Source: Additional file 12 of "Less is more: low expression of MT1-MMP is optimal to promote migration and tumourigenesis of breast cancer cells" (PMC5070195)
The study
The authors made human MCF-7 breast cancer cell lines that stably express different amounts of MT1-MMP, a membrane-bound matrix-degrading protease that parental MCF-7 cells lack, and compared their behaviour in 2D culture, 3D culture and chicken embryos.

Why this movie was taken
It is one of four matching movies (parental, C1, C2, C3) following cell colonies in 3D. By caption order and file number this is line C3, the lowest expresser of the three (MT1-MMP mRNA about 11-fold over parental); the frames carry no line label. Cells were embedded in 50 % Matrigel and filmed between days 2 and 5 of culture, at 37 °C and 5 % CO2. Single panel, 20× transmitted light, with no fluorescent marker described; the orange tint is not described as a marker. Z-stacks (100 µm, 5 µm steps) were taken every 30 min for 72 h, and the clearest focal planes were chosen for the movie, so some objects are out of focus. Printed clock 00:00 to 72:00 (h:min). Scale bar 100 µm.

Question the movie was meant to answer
How do the shape, outline and position of these colonies behave over three days in Matrigel?

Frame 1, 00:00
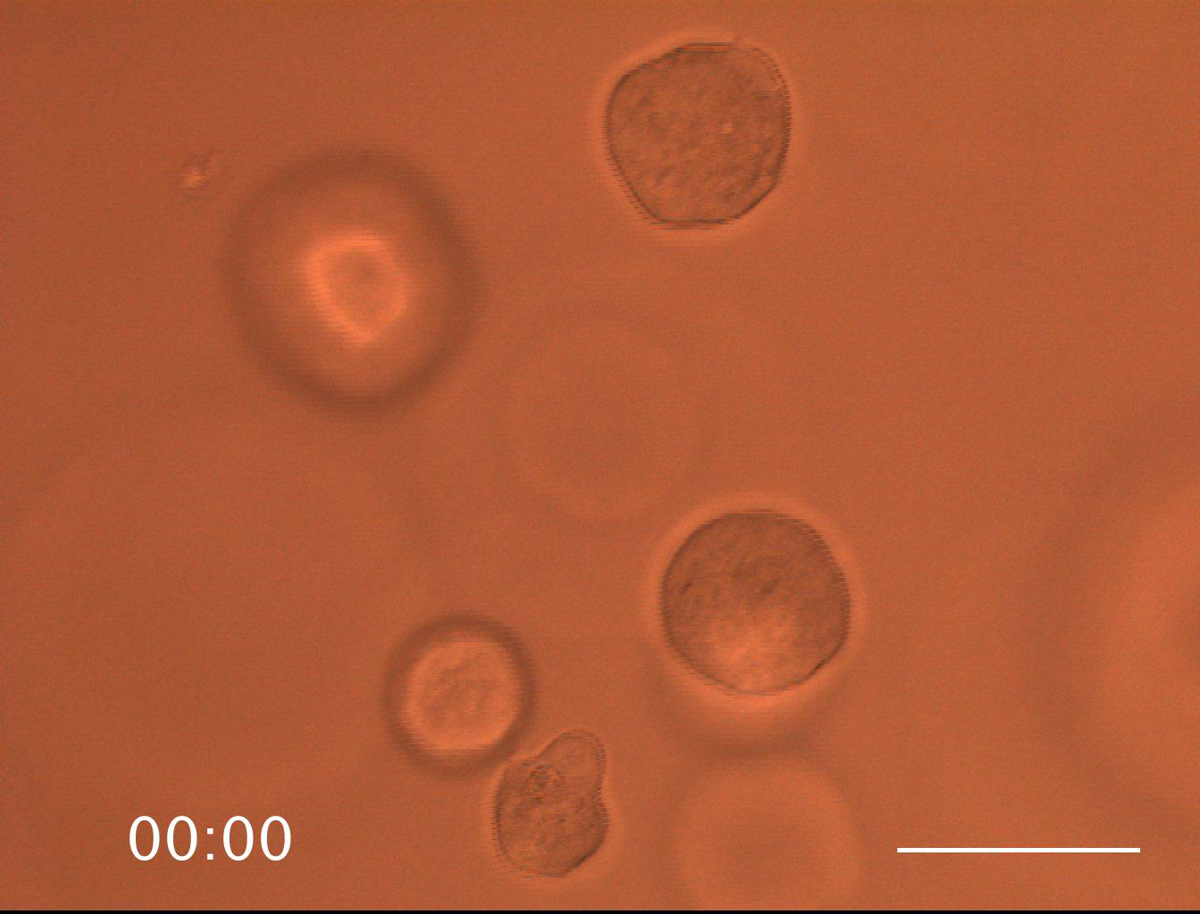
These are compact colonies of MCF-7 cells, a luminal breast cancer line whose cells normally hold together through E-cadherin junctions. They are embedded in Matrigel, a basement-membrane gel rich in laminin and collagen IV that both anchors integrins and physically confines growth. Parental MCF-7 cells lack MT1-MMP. This line, probably C3, carries a modest amount of the protease, which in other cells cleaves matrix at the cell surface and activates proMMP-2. The experiment asks whether that is enough to change how colonies hold their shape, extend into the gel or move through it.

At day 2 of culture, cohesion dominates. The two largest sharp colonies are about 75 µm across, far wider than one cell, with smooth, nearly continuous borders and no invasive strands. Cell-cell adhesion and cortical tension probably round them up against the gel. Their size seems large for two days of division from single cells, so some may have started as clumps. The smaller colony near the bottom, about 60 µm long, differs: it has a rounded lobe at one end, beside a neighbouring colony. That could be a bulging cell, unequal growth or two clusters joining; one frame cannot tell. The blurred discs are colonies at other depths, so their outlines cannot be judged.

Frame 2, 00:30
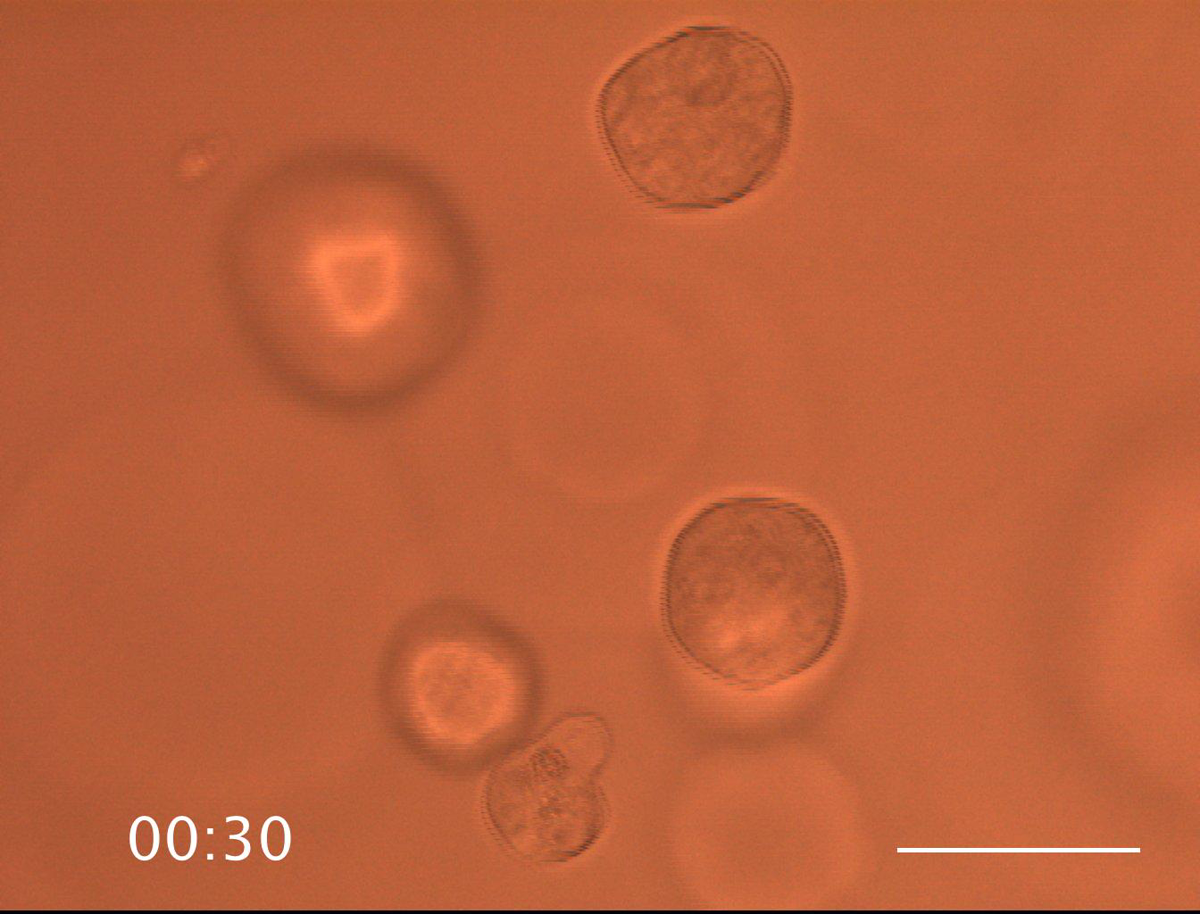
The small two-part colony is remodelling within half an hour, while the large ones keep their cohesive outlines. Its lobe now stands out as a smooth, pale bulge about 20 µm across, roughly one MCF-7 cell wide, and the notch where it meets the body is deeper. A cell partly squeezing out of the cluster, or a large pressure-driven bleb, would fit this speed, since actomyosin tension can reshape a surface in minutes. Growth or fusion of two clusters would probably be slower. The lobe is rounded rather than pointed, so it does not look like an invasive strand, and nothing here ties it to MT1-MMP. A small change of focal plane could also sharpen the notch.

The two large colonies stay near 75 µm across, with only slight changes in contour, as expected over so short a time. All the sharp colonies have shifted the same way, which suggests gel or stage drift more than migration.

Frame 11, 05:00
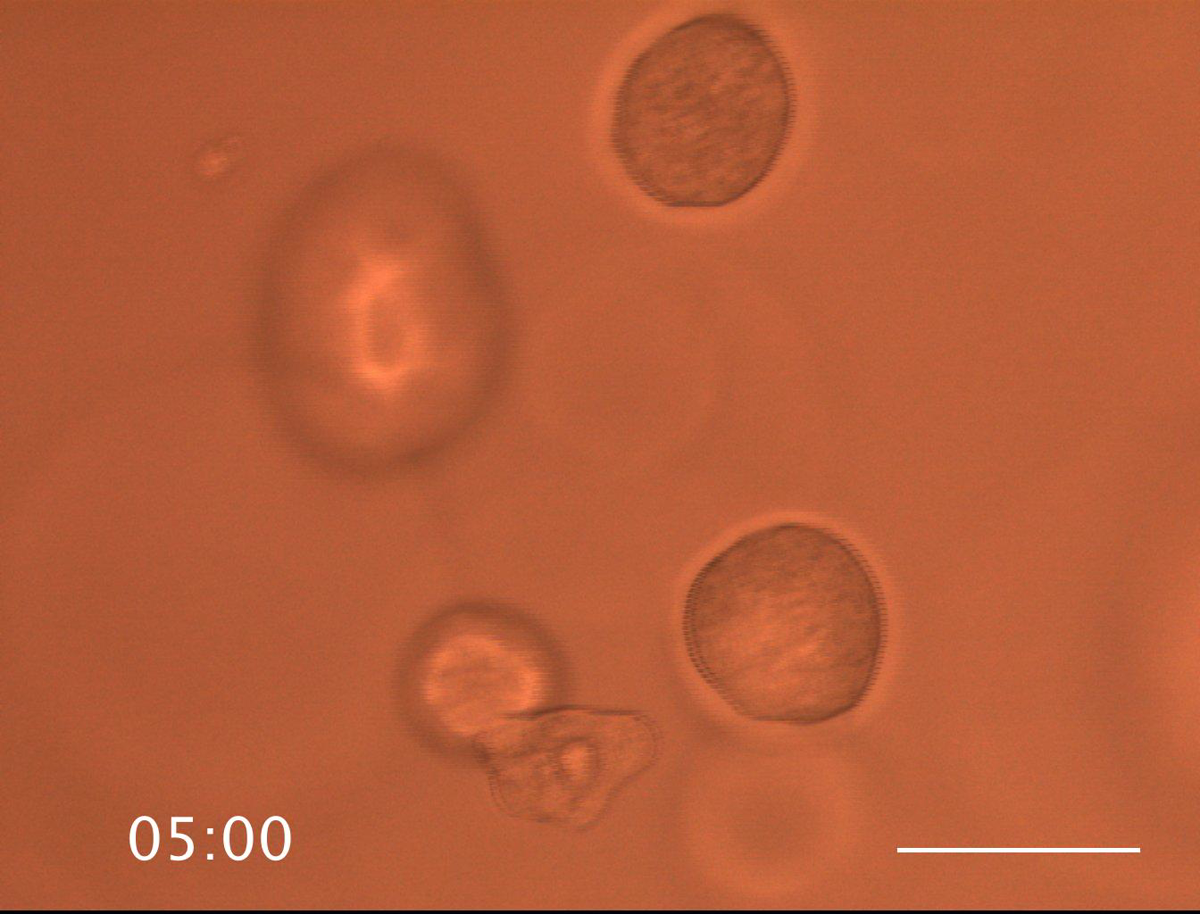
The small cluster is rearranging as whole cells rather than blebbing. Its lobe has persisted for hours, whereas blebs usually retract within minutes, so a bleb now looks unlikely. A ring-like inclusion, perhaps a vacuole or nucleus, moved into the lobe by about 02:00 to 03:00, as a second lobe pushed toward the blurred neighbour. By 05:00 the lobes have merged into a flatter, angular cluster with a broad extension. Actomyosin contraction and changing integrin grip on the gel probably drive this. Its edge overlaps the neighbour, but their different focus leaves contact unproven.

The large sharp colonies keep closed borders but change outline, one becoming taller and the other slightly wider, so their cells are probably rearranging while staying joined. The blurred colony also lengthens, though defocus exaggerates its size. Drift no longer explains all the movement: the lower large colony shifted roughly 13 µm relative to nearby debris, by migration or local gel deformation. Without the parental movie, none of this can be assigned to MT1-MMP.

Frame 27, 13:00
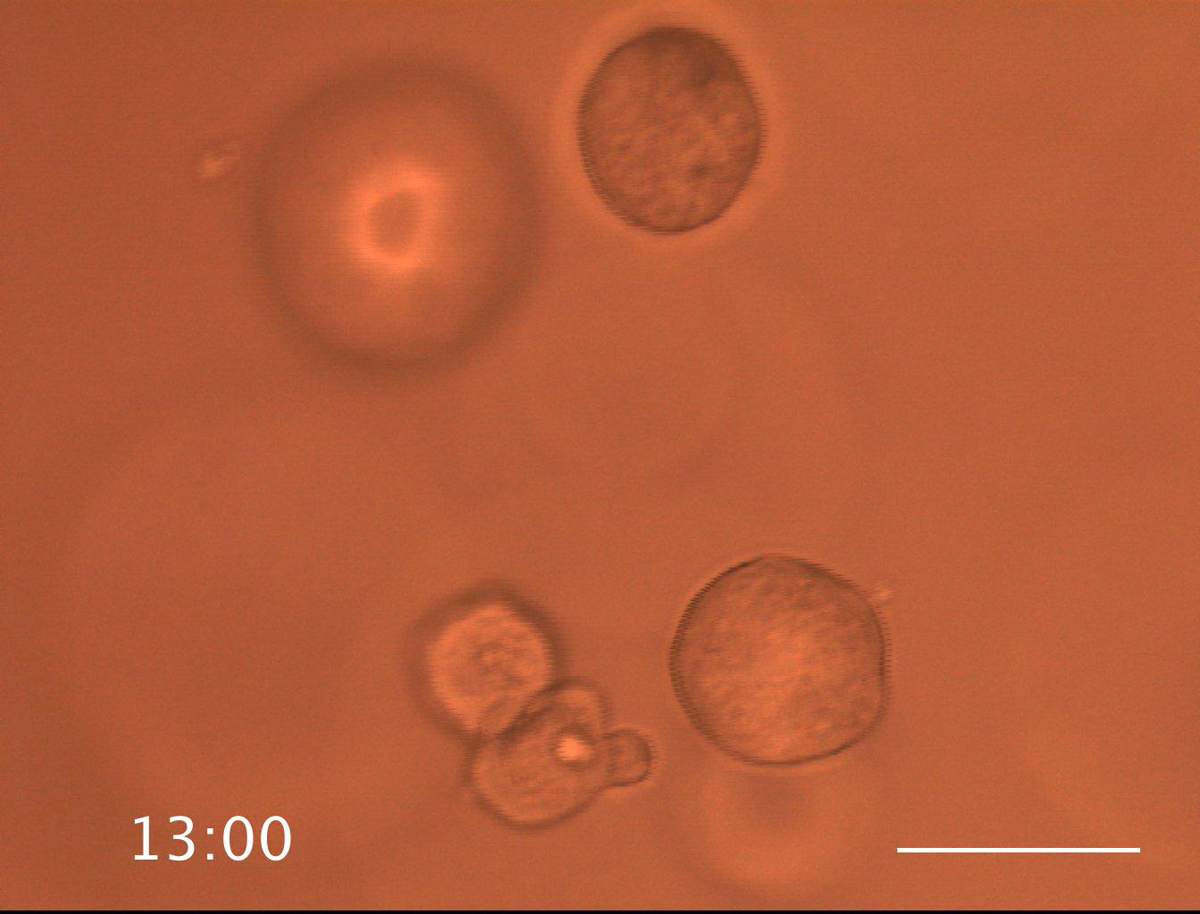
Whole colonies are now moving through the gel, or being carried by it, while staying closed and cohesive. The large blurred colony travels about 40 µm, mostly between 07:30 and 11:30, and rounds up from an oval. The lower sharp colony moves about 15 µm in the opposite direction, while the upper one moves about 16 µm mainly sideways, toward the large blurred colony. Debris barely shifts, so stage drift cannot explain these differing paths. Collective traction through integrins is likely, though colonies pulling on a shared soft gel could also do this. No strand leads the movement.

The lower colony broadens from roughly 76 to 86 µm, from growth, flattening or a changed focal plane.

The small cluster's broad extension was temporary: it rounds into a cell-sized lobe by 07:30, which persists on a narrowing neck, suggesting one cell held by limited adhesion. Its other side now meets the pale round neighbour. That colony lengthens by 10:00, comes into sharper focus, and by 13:00 the two share a flattened border with a notch at each end, so cell-cell contact is likely. The role of MT1-MMP remains untested here.

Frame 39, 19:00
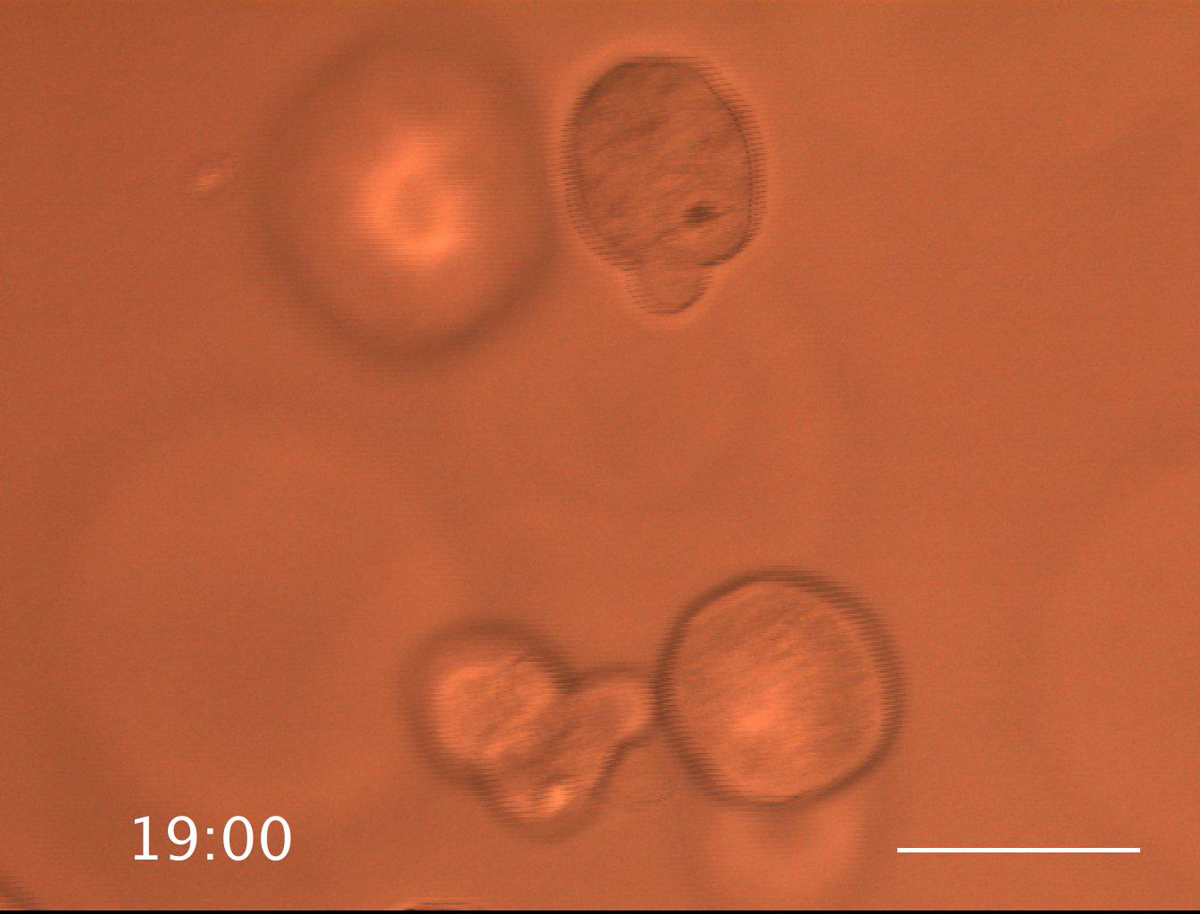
The small cluster and its pale round neighbour are coalescing, the first joining event visible here. At 14:00 a dark line still divides them along an interface about 40 µm long. That line thins by 15:30 and is largely lost by 18:00 to 19:00, although notches still mark the joint and the two halves sit at different focus. Spreading E-cadherin contacts under cortical tension would do this; it is not yet complete.

The cluster's free lobe advances roughly 18 µm, mostly after 16:00, and tapers toward the lower large colony. Traction on shared matrix could guide it; the tip now appears to touch, but adhesion is unproven. The necked lobe swells slightly and fades to a ghostly outline, so it may be a lysing cell or fluid-filled bleb rather than a loosely attached cell, though focus contributes. The lower colony remains closed; its apparent broadening is partly defocus.

The upper large colony loses its smooth outline: one end becomes angular by about 17:00, then pushes out a rounded lobe about 30 µm wide within two hours, while its body stays compact. This resembles a cell or two bulging out under actomyosin pressure where cortex, junctions or matrix yield, rather than a pointed invasive strand.

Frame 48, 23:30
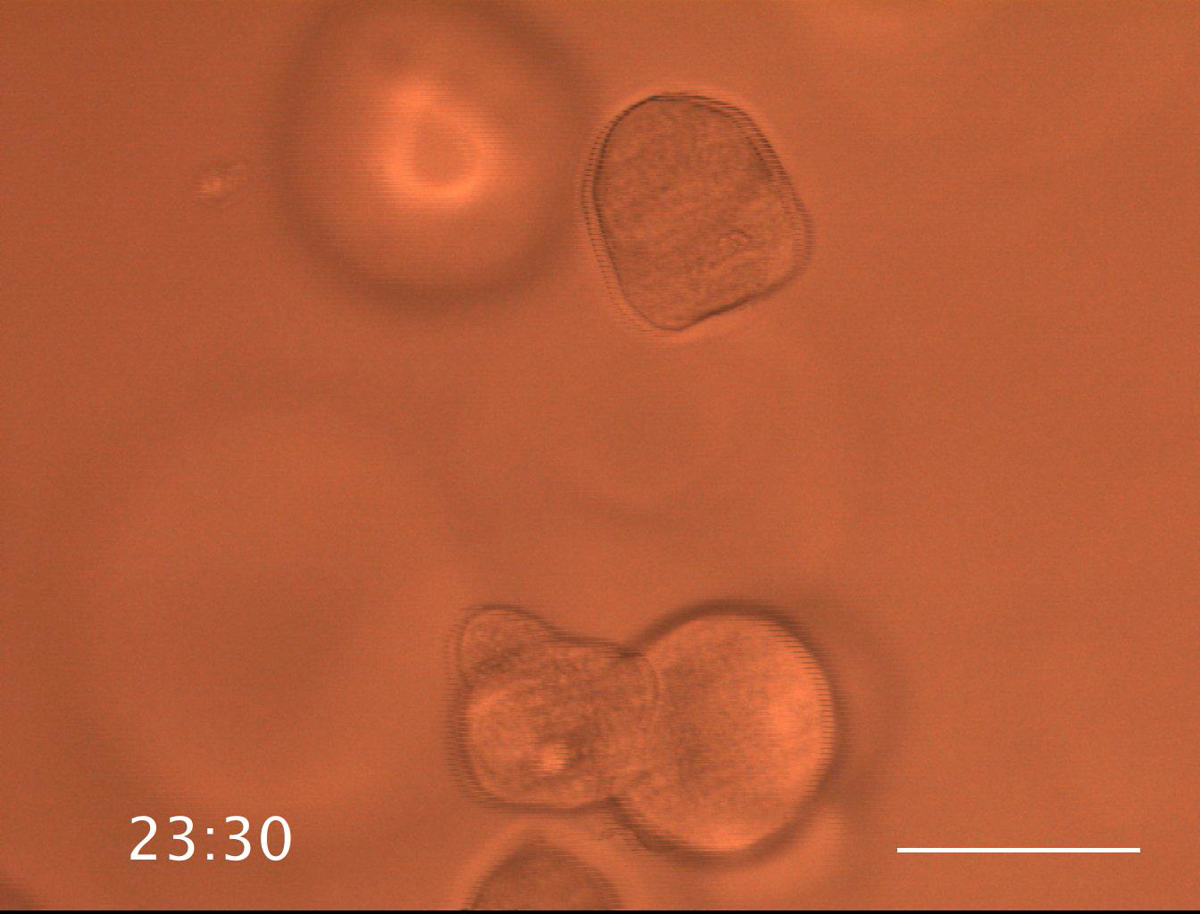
The merged cluster, made of the small cluster and its pale neighbour, is now joining the lower large colony, so three starting colonies are becoming one. The notches between the first two fill by about 21:30. The tip that only appeared to touch at 19:00 widens into a broad interface by 21:00, and by 23:30 the waist is roughly 60 µm across. The large colony moves about 25 µm toward the cluster, which shifts to meet it, while debris moves only about 5 µm. E-cadherin adhesion plus actomyosin tension could zip them together, but the cluster's edge still shows across the large colony, so overlap in depth remains possible.

The ghostly lobe caught between them becomes a pale ball at 20:30, then crumples, favouring a dying cell or collapsing bleb. Another rounded lobe emerges at the cluster's far end from about 22:00.

The upper colony's bulge peaks at 19:30 as two rounded lobes, together nearly 30 µm long, on a narrow neck, almost pinched off. The colony then draws them back by about 21:00, so junctions or tethers held and no cell escaped. Its body moves about 20 µm, largely in the direction the bulge had pointed, so the bulge may have preceded a collective step. Another colony advances into view toward the joining pair.

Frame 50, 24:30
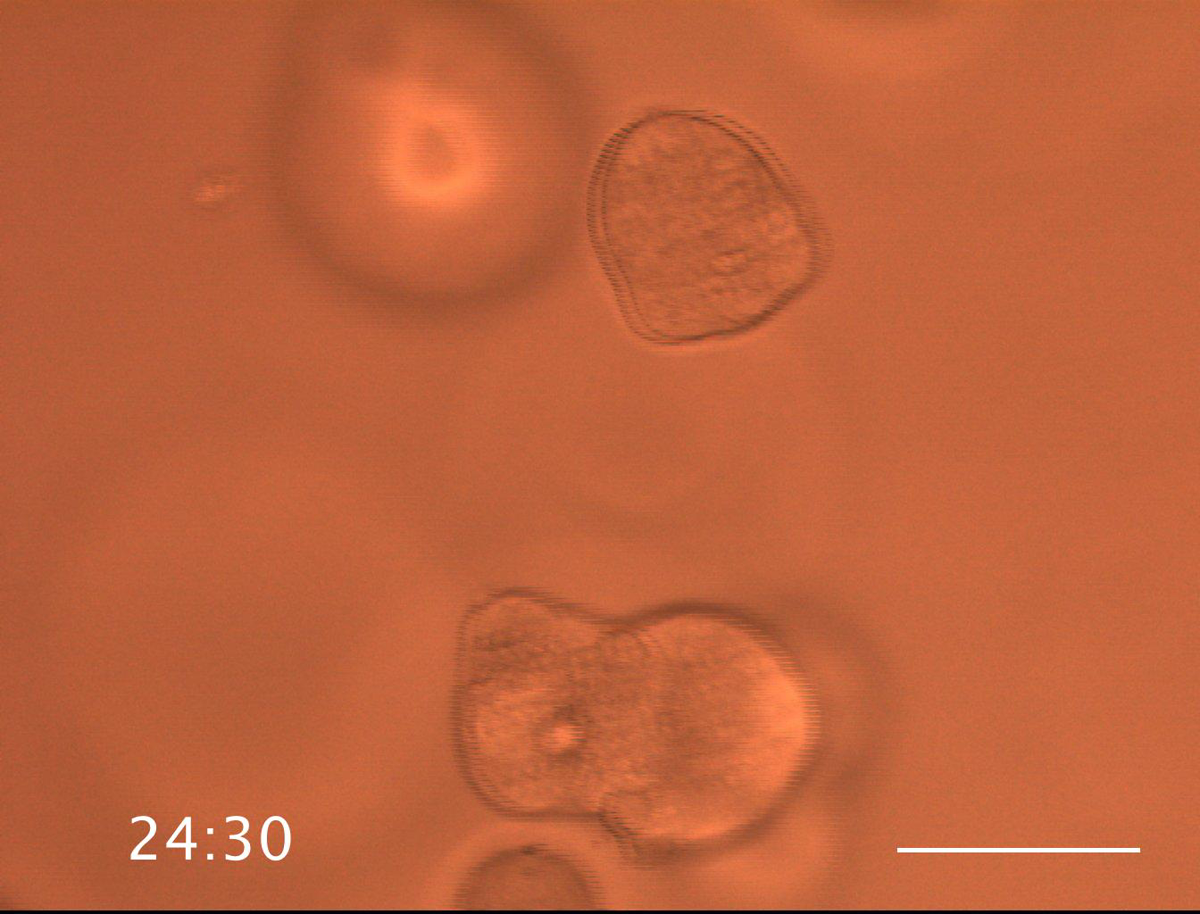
The merged cluster and the lower large colony are closing up into one body, which strengthens the case for true coalescence. Their waist widens from about 60 to 75 µm in an hour, while the pair shortens by roughly 5 µm as the large colony's far side draws inward. The cluster's edge, which crossed the large colony at 23:30, is largely lost by 24:00, leaving only a faint arc near the upper notch. E-cadherin contacts probably spread while cortical tension shrinks the exposed surface, although a focal change could also hide the edge.

The cluster's far lobe broadens and its notch fills, so it is probably being reabsorbed as cells rearrange. In the lower notch, a rounded profile about one cell wide appears where the crumpled material lay; it could be that remnant or a displaced cell.

The upper colony stays closed and shifts only slightly beyond drift. The lower neighbour rounds its tip and stops advancing, so its approach has at least paused.

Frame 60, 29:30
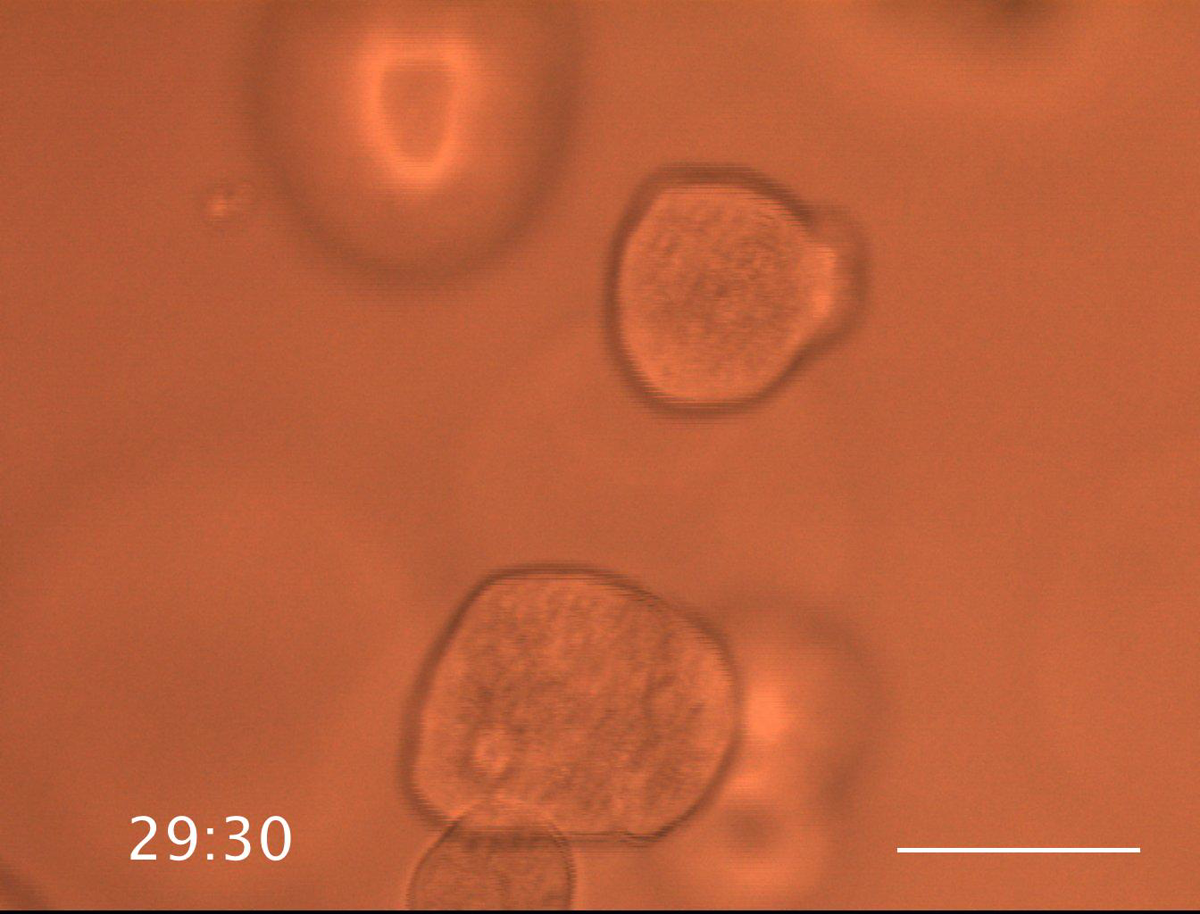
The merged cluster and the lower large colony finish coalescing into one rounded mass, which now contains three of the starting colonies. The waist fills by about 28:00, leaving a smooth body roughly 140 µm long instead of 150, without an internal boundary. Overlap in depth alone would not explain this shared contour; spreading E-cadherin contacts under cortical tension probably would. The cluster's far lobe pushed out again until 26:00 and merged by 27:00, so I called its reabsorption too early. The notch remnant lingers as a small flap at 27:00, then is lost, absorbed or out of view. The bright inclusion stays at the cluster-derived end, hinting at limited cell mixing.

The lower neighbour resumes its advance, about 18 µm. Its edge now crosses the fused body, with both outlines visible, so this is overlap, not yet fusion.

The upper colony moves roughly 23 µm beyond drift, toward the fused mass. It extends and withdraws one small bulge, then forms another on a different side from 28:00: repeated, reversible probing rather than strand invasion.

